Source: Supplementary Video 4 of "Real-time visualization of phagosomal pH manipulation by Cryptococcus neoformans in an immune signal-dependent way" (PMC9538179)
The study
The authors label yeast cells with a pH-sensitive dye, add them to human THP-1 cells differentiated into macrophages, and follow uptake and the pH around the fungus by live microscopy. They compare Cryptococcus neoformans with other yeasts, and unstimulated macrophages with cytokine-treated ones.

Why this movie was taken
It is one of several example movies of C. neoformans with THP-1 macrophages. The fungus (strain KN99α) makes cytoplasmic mCherry (red), was coated with human serum and carries pHrodo Green on its surface (green; non-fluorescent at neutral pH, brighter as pH falls towards 4). The grey image is transmitted light. Single panel, 40x objective, one frame every 3 min; the printed number is time in minutes, 0 to 177. Scale bar 10 µm (given for the matching figure stills). The macrophage treatment in this movie is not stated.

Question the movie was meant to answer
How do the macrophage and the fungal cells interact over time, and what does the pHrodo signal on the fungus do, if anything, before and after any uptake?

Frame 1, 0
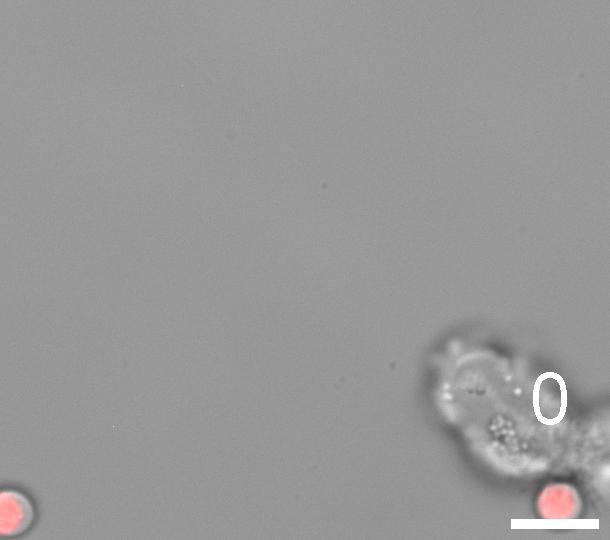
A macrophage hunts a yeast that can survive inside it, and the dye on the yeast reports the pH of whatever space the fungus occupies. THP-1 macrophages normally recognise serum-coated particles through complement receptors and, if antibody is present, Fc receptors. Actin then pushes membrane around the target and seals it into a phagosome, which the V-ATPase and fusion with endosomes and lysosomes usually acidify within minutes to tens of minutes; phagosomes holding beads reach about pH 5 within 15–30 min (PMC6021110). C. neoformans tolerates acid and, in other work, can alter phagosome maturation, divide inside it or leave the host alive, so neither uptake nor acidification can be assumed.

At the start, one macrophage lies with a compact body about 15 µm long, its cytoplasm holding a cluster of granules or vesicles. The body joins a granular lobe only partly in view, probably the cell's own rear. One yeast, about 5 µm across, sits against or very near this junction. It still looks external, with its whole outline clear of the macrophage, though a single plane cannot prove binding. Another yeast lies far away. Both retain cytoplasmic mCherry, consistent with intact cells, and neither shows detectable pHrodo signal, as expected in near-neutral medium. This is the pre-uptake baseline: a later rise in pHrodo would point to an acidified compartment.

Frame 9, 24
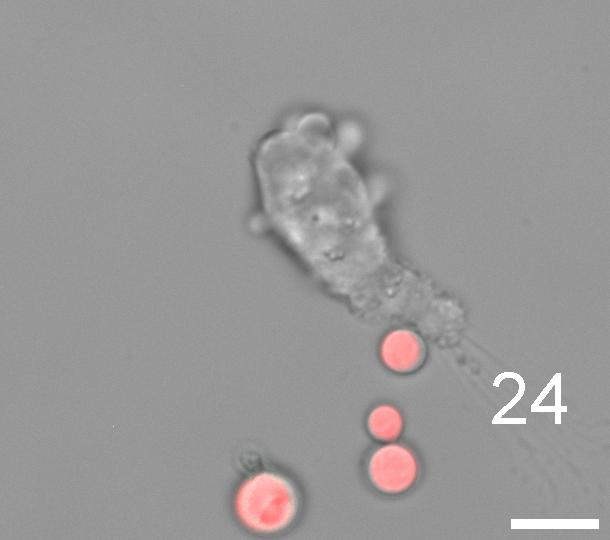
The macrophage is crawling and towing a yeast it has bound but not engulfed. Its body elongates away from the starting site while blunt, bleb-like protrusions form and disappear at the front. A thin neck joins the body to a knobbed rear, which trails fine retraction fibres still stuck to the substrate. By 15 min the neck is stretched; it then shortens and thickens as the rear catches up, probably through actomyosin contraction.

The yeast stays against the rear for about 25 µm (roughly 1 µm/min), which supports real adhesion, probably through complement or Fc receptors. Its outline remains whole and pHrodo undetectable, so binding has not led to visible uptake or acidification. The rear may simply be poor at building a phagocytic cup. More yeasts come into focus by 24 min, probably settling from the medium; a touching small–large pair may be mother and bud.

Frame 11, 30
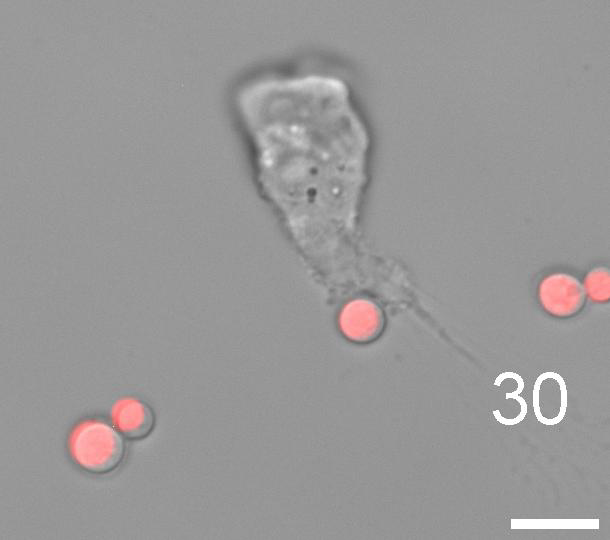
The macrophage keeps crawling with the yeast bound at its rear, but it seems to change how it drives its front. The rounded blebs present at 24 min dwindle by 27 min and are gone by 30 min, leaving a broad, smooth leading edge. This probably reflects a switch from pressure-driven blebbing to actin-driven protrusion, though actin is not labelled. The rear narrows and still pulls on a taut retraction fibre, so it continues to detach as the body advances.

The bound yeast travels about 6 µm in 6 min, matching its earlier pace. The loose yeasts drift in other directions, and a small–large pair shifts tens of micrometres if it is the same pair throughout, so medium flow alone does not explain the bound yeast's movement. It now nestles against the ragged rear membrane, yet most of its outline stays exposed and no pHrodo signal appears: adhesion persists without clear engulfment or acidification.

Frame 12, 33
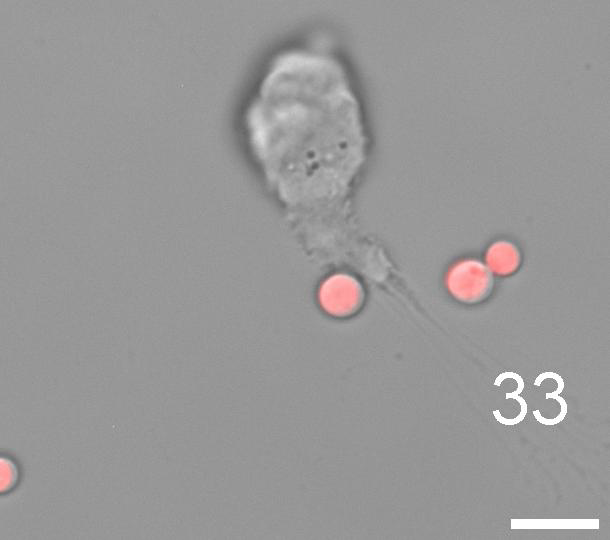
The macrophage draws itself together and hauls its rear forward, and the bound yeast comes with it. The rear and the yeast each advance nearly 4 µm in the same direction, while the front gains only about 3 µm, as expected if actomyosin contraction is pulling in the tail. The body becomes rounder and more lobed. The broad leading edge at 30 min was therefore short-lived, and my suggestion of a lasting switch to actin-driven protrusion now looks weak. The tail thins into at least two retraction fibres, so some substrate contacts still resist release.

The bound yeast keeps its full outline outside the cell and shows no pHrodo signal, so the stall at binding continues.

Assuming the same pairs are followed, one small–large pair drifts about 10 µm towards the macrophage while the other is carried almost out of view. Both move broadly the same way, so medium flow is more likely than attraction. The approaching pair rotates slightly but stays together, which fits a mother and bud still joined.

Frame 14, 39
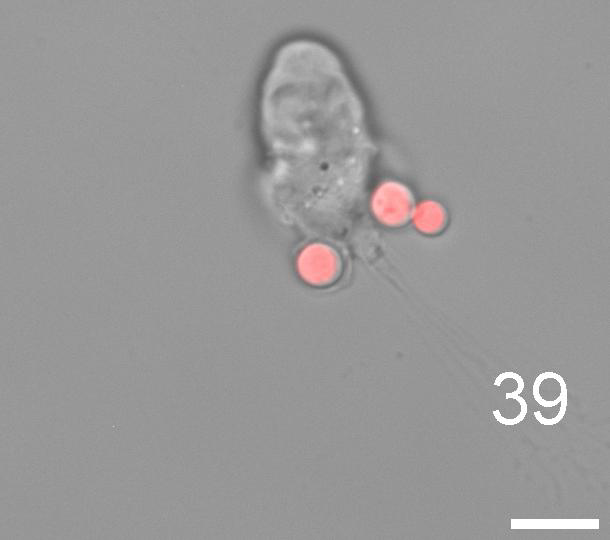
The macrophage appears to begin engulfing the yeast it has towed for more than half an hour. At 36 min the yeast still has a bare outline against the rear; by 39 min a thin rim of membrane curves around it, continuous with the cell's tail. This fits a phagocytic cup, probably built by actin polymerising beneath the engaged receptors, and it weakens my idea that the rear is poor at making one. One plane cannot show whether the cup has sealed. pHrodo remains undetectable, so there is no sign of an acidified compartment yet.

Crawling stalls as the cup appears: the front gains about 2.5 µm by 36 min, then slips back about 1 µm, while the neck shortens and brings the cell body close to the yeast. Engulfment may be competing with migration for actin and membrane.

The small–large pair travels another 12 µm and its larger cell now touches or nearly touches the macrophage's flank. A small spike and faint veil of membrane lie nearby, but capture is unproven.

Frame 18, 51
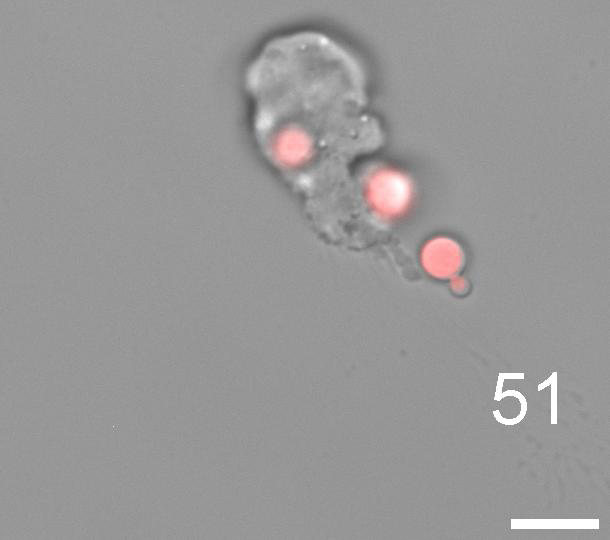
The macrophage appears to finish engulfing the towed yeast. Membrane encircles it at 42 min and swells into a thick collar by 45 min, probably actin-driven. By 48 min the collar has gone and the yeast lies within the cell body outline, most simply in a new phagosome, though one plane cannot show that membrane has sealed above it. It moves about 8 µm forward between 45 and 48 min, then more slowly. Cell contraction probably contributes, perhaps with microtubule motors. By 51 min it begins to blur, so it is probably rising above the focal plane.

The front retreats about 4 µm while the collar forms, then spreads forward again once the yeast is within the outline, which strengthens the idea that engulfment competes with crawling. The yeast keeps its mCherry but shows no pHrodo signal, so any acidification is still undetectable minutes after the membrane closed around it in this plane.

The small–large pair blurs as it tilts or lifts out of focus but stays at the flank, suggesting capture without clear uptake; its white glare is out-of-focus transmitted light, not pHrodo. Another yeast with a small bud drifts close to the shortening tail.

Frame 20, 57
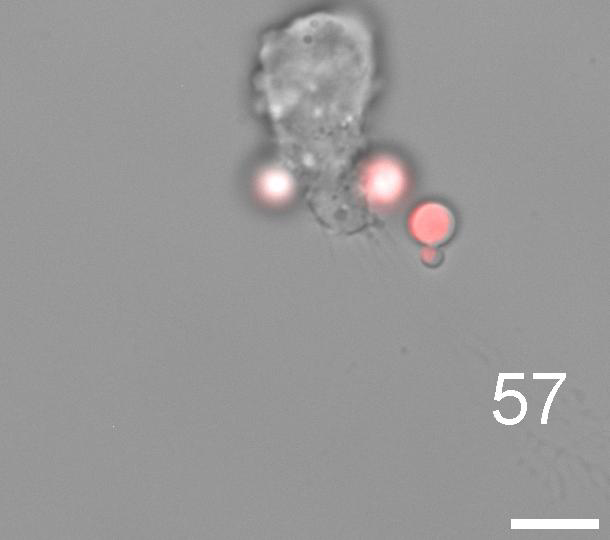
The macrophage carries the yeast I called engulfed out of the focal plane, so whether it still encloses that yeast can no longer be read. At 54 min the yeast still overlaps the cell edge; by 57 min it lies beside the narrowed rear, outside the in-focus cell outline, having moved about 4 µm backward while the front gained only about 1 µm. Its mCherry has blurred and weakened frame by frame since 48 min, as expected of a yeast rising to a height where the cell's own edge is not visible. It may therefore sit in a raised lobe of the cell, ride on the upper surface, or lie in an unsealed cup that has reopened. Expulsion from a sealed phagosome (vomocytosis) is possible but would be unusually early: in other work it occurs hours after ingestion (PMC9302974). No pHrodo signal is detectable, and the white centre is transmitted-light glare.

The macrophage withdraws its thin tail into a rounded rear, leaving short retraction fibres. At 54 min its flank curves around the inner side of the captured pair, perhaps a shallow cup, but blur at 57 min hides any progress. The budded yeast follows the rear while rotating, so it is loosely tethered or drifting.

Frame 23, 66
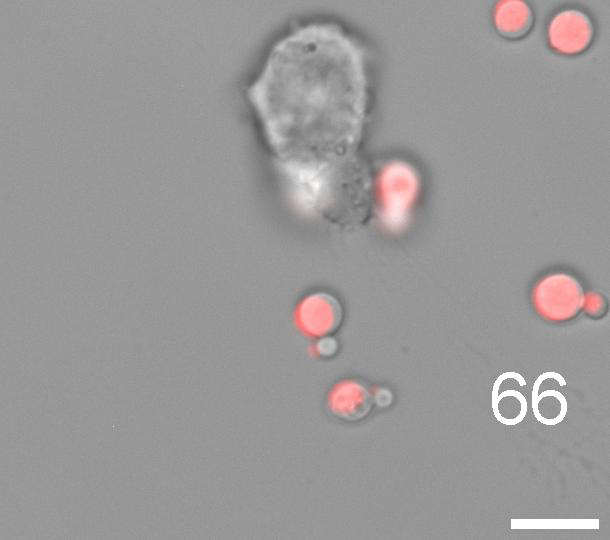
The macrophage stops crawling, and the towed yeast moves back towards its neck. Through 60 min that yeast sits beside the neck, then by 66 min it shifts about 4 µm inward, where a bright, blurred mass merges with the cell edge over its faint mCherry. This is probably part of the cell lying around or over the yeast above the focal plane, so the yeast has been held throughout rather than released. Neither sealing nor uptake can be judged.

Meanwhile the front slips back about 1 µm and the rear stays put. If membrane is being extended around the yeast, this would fit engulfment competing with migration.

The captured pair tilts until mother and bud are both distinguishable, but stays at the rear flank without visible membrane around it, so the suspected cup has not progressed. The budded yeast lingers until 63 min and has left by 66 min, so it was never firmly held. mCherry is displaced from the outlines of passing yeasts, probably because they move between exposures, so seemingly unlabelled buds need not be damaged. No pHrodo signal appears.

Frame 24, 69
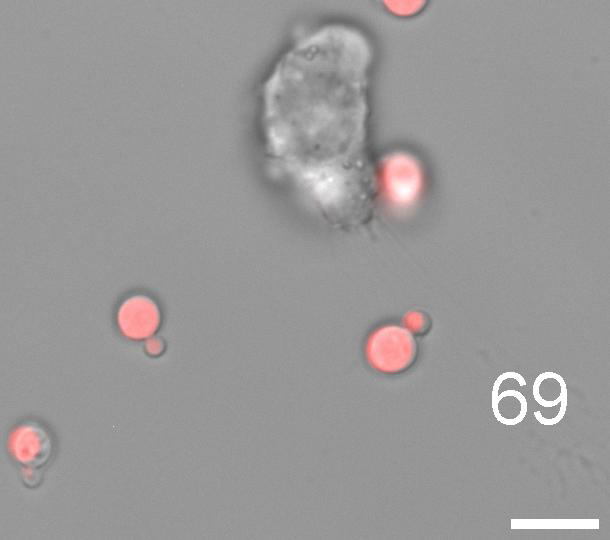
The macrophage seems to draw the towed yeast further in, towards the junction of its body and rear. The bright mass over that yeast shifts about 2 µm inward and now lies within the cell outline, and the notch between body and rear fills in. This supports tethering rather than release and fits membrane closing around the yeast, but the yeast could still be riding on top. Its mCherry is now barely detectable, most likely because it sits out of focus rather than because it has lysed. No pHrodo signal appears, so there is still no evidence of acidification.

The macrophage makes little net advance: it pulls in its side spike and pushes a smooth lobe from one side of the front, while retraction fibres still anchor the rear.

The captured pair stays on the rear flank, its bud now hidden behind or over the mother, probably by tilting, with no visible cup. The free budded yeasts, if matched correctly, all drift roughly 20 µm or more the same way, as expected of flow, so the pair's staying put strengthens the case for adhesion.

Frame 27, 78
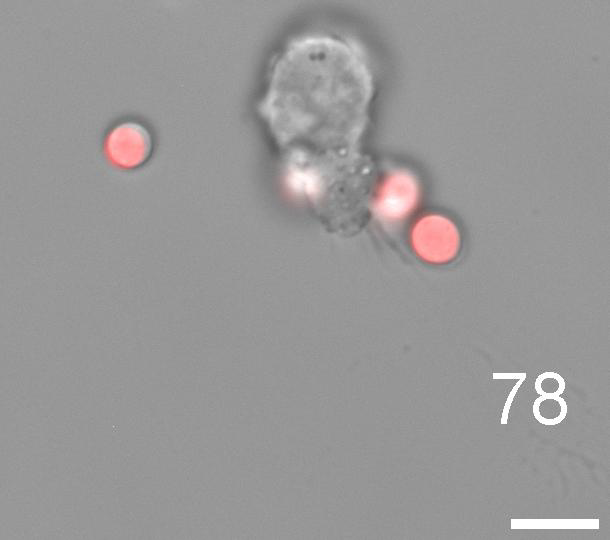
The macrophage has stopped advancing and rounds up, and the towed yeast shifts back out to its flank instead of going deeper. The front retreats just over 1 µm and loses its smooth lobe, while the notch between the rounded body and the granular, still-anchored rear reopens. The blurred mass over the towed yeast shifts about 2.5 µm outward into that notch, and its mCherry becomes visible again, which argues against lysis. The mass never resolves into a membrane edge, so an open cup, a ride on the upper surface and a yeast already enclosed in a raised lobe all remain possible.

The captured pair slides about 1.5 µm rearward and tilts, still without a visible cup. Another yeast arrives beside it by 78 min, near retraction fibres that now look more numerous. It travels broadly with the drift of the free yeasts, so capture is unproven.

No pHrodo signal appears on any yeast, as expected if all remain in near-neutral surroundings, though this alone cannot exclude a non-acidified phagosome.

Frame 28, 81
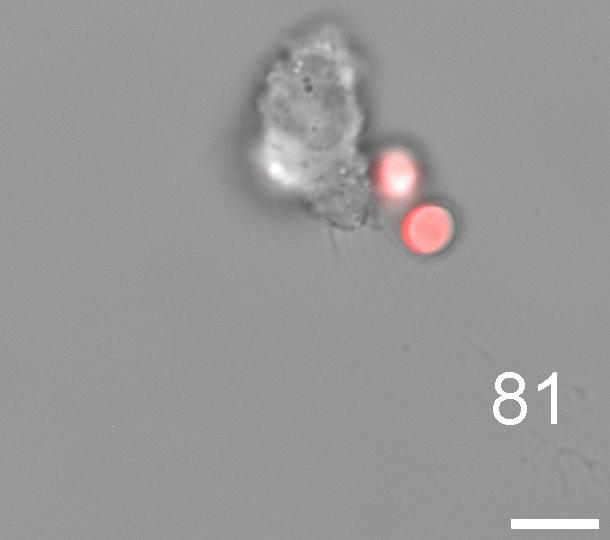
The macrophage resumes pushing at its front and swells over the flank where it held the towed yeast, whose fate is now unclear. A thick, out-of-focus bulge fills the notch that was open at 78 min, and no mCherry is detectable there. The macrophage may have wrapped the yeast above the focal plane, or the yeast may have detached and the bulge be cell body alone. Since its mCherry faded at 69 min and then returned, lysis is not the best explanation.

The front turns from smooth and round to a narrow, ruffled tip about 1.5 µm further on, probably through renewed actin protrusion, while the rear stays anchored and two dark vesicles shift rearward by over 3 µm.

The captured pair moves about 2.5 µm forward along the flank. The newcomer follows by about 1.5 µm while the distant free yeast leaves view, which makes its attachment, to the pair or to the macrophage's fibres, more likely. Neither shows a cup, and no pHrodo signal appears.

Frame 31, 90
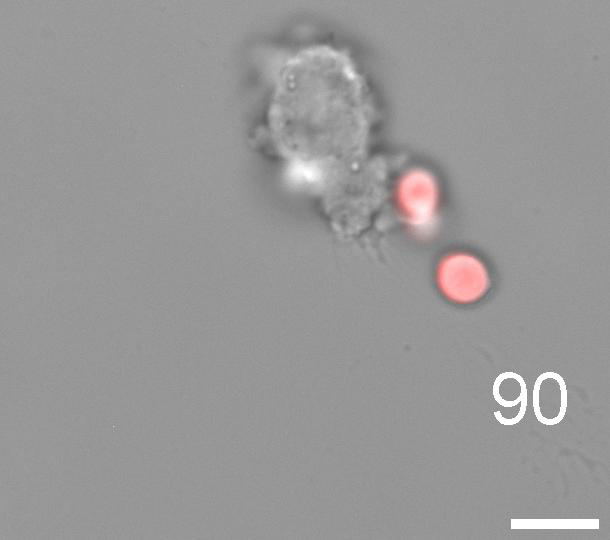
The macrophage gives up its forward push, rounds its body again and blebs on several sides, while one contact with yeast fails. The sharp front pulls back about 2.5 µm, although blurred lobes remain around it, and the rear stays anchored by fibres. This fits cortical contraction with repeated blebbing rather than steady crawling.

The towed yeast is probably still held: faint mCherry returns in the bright mass at 87 min, then fades again. Detachment, which I considered at 81 min, is now less likely. The mass shifts about 3.5 µm into the reopening notch beside the neck, but uptake cannot be confirmed.

The newcomer stays put until 84 min, then moves off faster and faster, about 7 µm by 90 min, so the attachment I inferred was weak or absent. The captured pair shifts over 3 µm rearward and outward but remains nearby. Small protrusions from the rear now flank it, possibly exploratory or an early cup, though they do not enclose it. No pHrodo signal appears.

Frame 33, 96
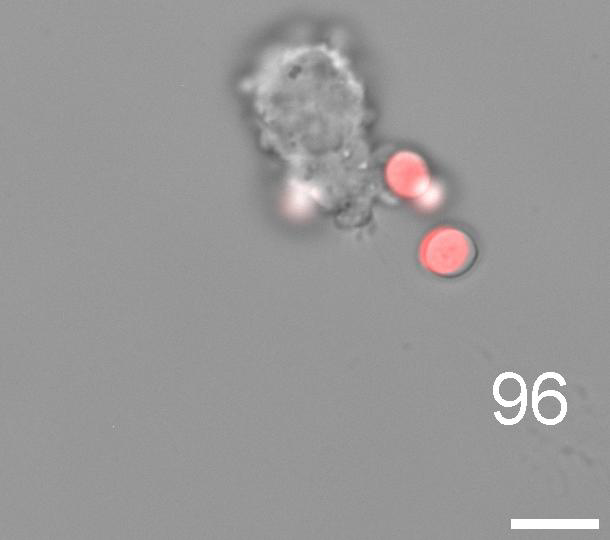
The macrophage gathers its body and rear together and brings the captured pair closer, while the towed yeast shifts outward. The neck thickens, the body widens by about 1.5 µm on one side and the rear tip draws in about 1 µm as its fibres shorten, yet the front gains nothing. This fits actomyosin contraction without crawling.

The captured pair moves more than 2 µm inward and forward, mostly by 93 min, as the bud swings outward. By 96 min, two curved protrusions flank the mother's inner side. This strengthens the early-cup reading, although most of her outline is free and the outward bud may hinder closure.

The towed yeast's bright mass shifts about 2.5 µm rearward and its mCherry returns, so the yeast is still held, but it stays above the focal plane and its enclosure cannot be read.

The newcomer pauses, then comes back about 4 µm by 96 min, so my "failed contact" was premature: a loose tether or changing drift could explain this. pHrodo remains undetectable on all the yeasts, giving no sign of acidification.

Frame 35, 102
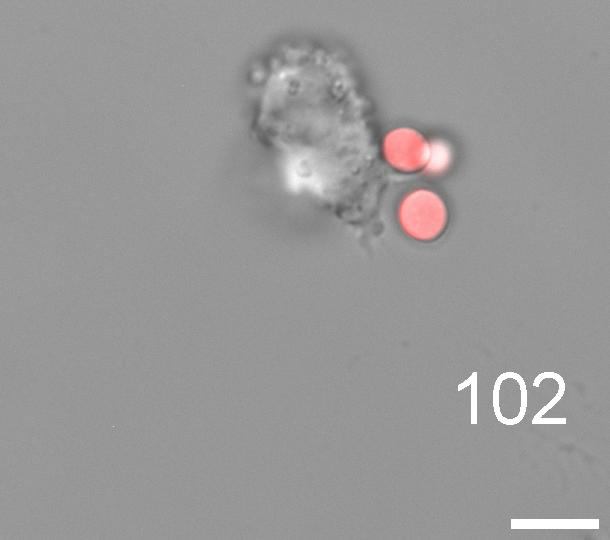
The macrophage merges its body and rear into one tapering mass and blebs around the front, but it stops short of enclosing the captured pair. The neck disappears and many small rounded blebs stud the front, which gains no ground; this fits cortical contraction, while short fibres still hold the rear.

The pair slides nearly 3 µm forward along the flank, mostly after 99 min, and pivots so that the bud points outward. The mother now presses against the cell edge, but only one thin protrusion remains beside her, so the early cup I favoured at 96 min has not progressed. It may have been exploratory.

The newcomer approaches steadily, about 5 µm in 6 min, stopping just short of the rear. An unseen tether or drift could explain this.

The towed yeast's mCherry fades by 99 min as its bright mass moves over 2.5 µm inward. This has reversed before, so it suggests covering or defocus rather than proven uptake. No pHrodo signal appears.

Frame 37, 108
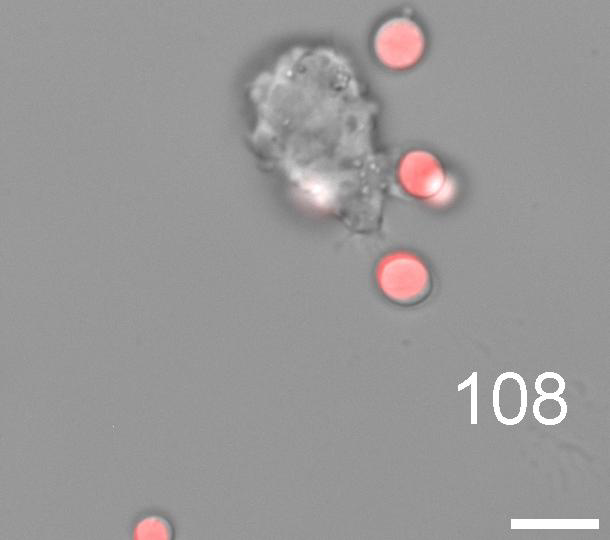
The macrophage keeps hold of the captured pair by a short membrane bridge, while the newcomer leaves. At 105 min the pair and newcomer shift together by just over 2 µm, rearward and outward, suggesting a common flow. By 108 min the newcomer has gone over 6 µm further, whereas the mother moves only about 1 µm, with thin protrusions spanning the gap from the flank to her inner side. This difference is good evidence of tethering, and it makes drift the better explanation for the newcomer's earlier approach. The protrusions are probably actin-rich, but they do not enclose her. Refractile vesicles now line the nearby cytoplasm; whether they serve the contact is unknown.

Small blebs at the front give way to broader lobes without advance, and the rear lobe fills out backward by over 1 µm. The towed yeast's mCherry returns by 105 min and strengthens as its mass shifts 2–3 µm rearward, so it has been neither lysed nor lost. No pHrodo signal appears. Other yeasts pass by, one close to the front, without proven contact.

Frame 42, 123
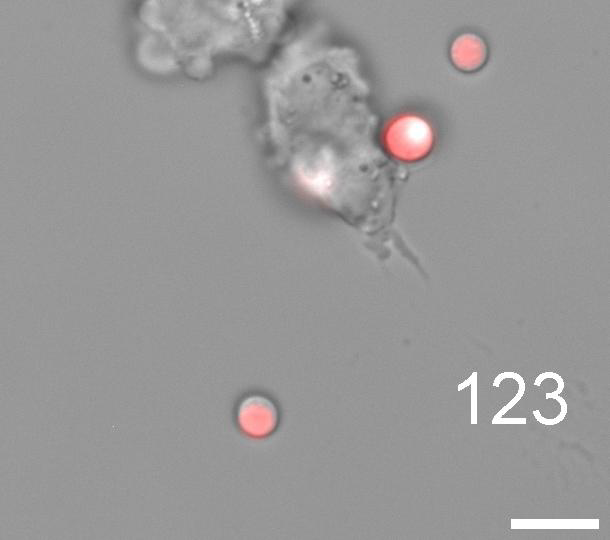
The macrophage pulls the captured pair up against its flank but does not engulf it, and a second macrophage arrives at its front. After 111 min the mother moves about 4 µm forward and over 1 µm inward, closing most of the gap bridged at 108 min. Free yeasts sweep past meanwhile, so retraction of the tether is more likely than drift. A thin membrane strip lies under her at 117–120 min, then only a small knob, so any cup is partial and short-lived. The bud tilts over or behind her.

The rear extends processes 6 µm or more backward, briefly broadening into a flat foot. Because the rear edge barely moves, these are probably active protrusions rather than retraction fibres.

The blebbing second macrophage comes into view by 117 min and meets the first by 123 min, whose front spreads towards it; attraction or chance could explain this.

The towed yeast's notch fills in and its mCherry persists, so covering remains possible. No pHrodo signal appears.

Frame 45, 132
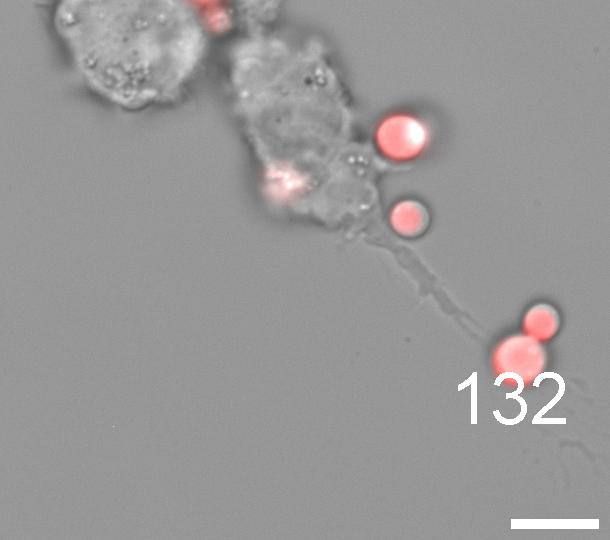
The macrophage moves off sideways and throws out a long rear process while keeping hold of both yeasts. Its body shifts 2–3 µm, yet the process tip stays put to 126 min and then reaches about 10 µm farther backward by 129 min. Tension alone would not do this, so rapid, probably actin-driven extension is likely. It reaches old trail remnants, which may guide it.

The second macrophage rounds up and separates from the first, so their contact was brief.

The captured mother lags as the cell moves, reopening a gap. A thin membrane strip under her suggests she remains tethered, not engulfed. Another small yeast drifts in and slows to about 1 µm in the last 3 min, while a budded yeast sweeps roughly 20 µm to the process tip. The contrast favours adhesion for the small yeast, though the newcomer earlier paused and left.

The towed yeast travels with the cell as a mottled mCherry mass at its edge, perhaps under membrane. No pHrodo signal appears.

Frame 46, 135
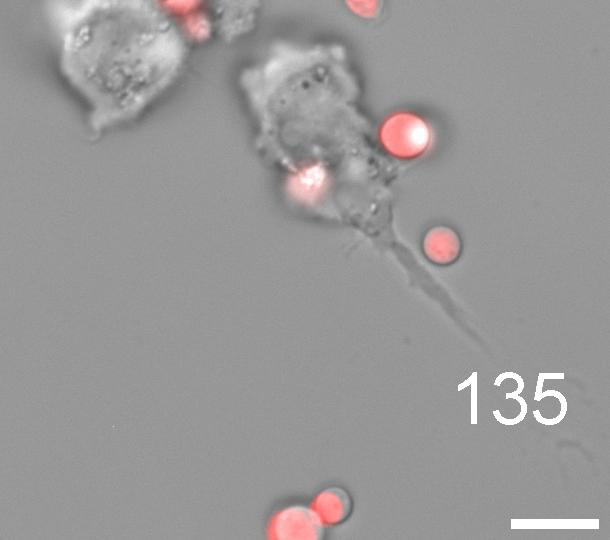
The macrophage swings back towards the captured mother cell, undoing much of its earlier sideways move. Its body and rear shift 2–3 µm while she moves only about 0.5 µm, so the cell closes the gap rather than reeling her in. Her outline stays exposed, with only a fine membrane strand beneath her: still tethered, not engulfed.

The rear process stays extended but becomes straighter and smoother, and its split distal end narrows to one taper. This probably reflects tension between an anchored tip and the moving cell body. It holds neither nearby yeast: the budded one has left its tip, and the small one moves nearly 5 µm away, so the adhesion I favoured for the small yeast at 132 min now looks unlikely.

The second macrophage draws out a pointed protrusion and moves about 2 µm farther away; a yeast beside it shifts similarly, possibly bound. The towed yeast again travels with its host, keeping mCherry without detectable pHrodo signal, so acidification remains unshown.

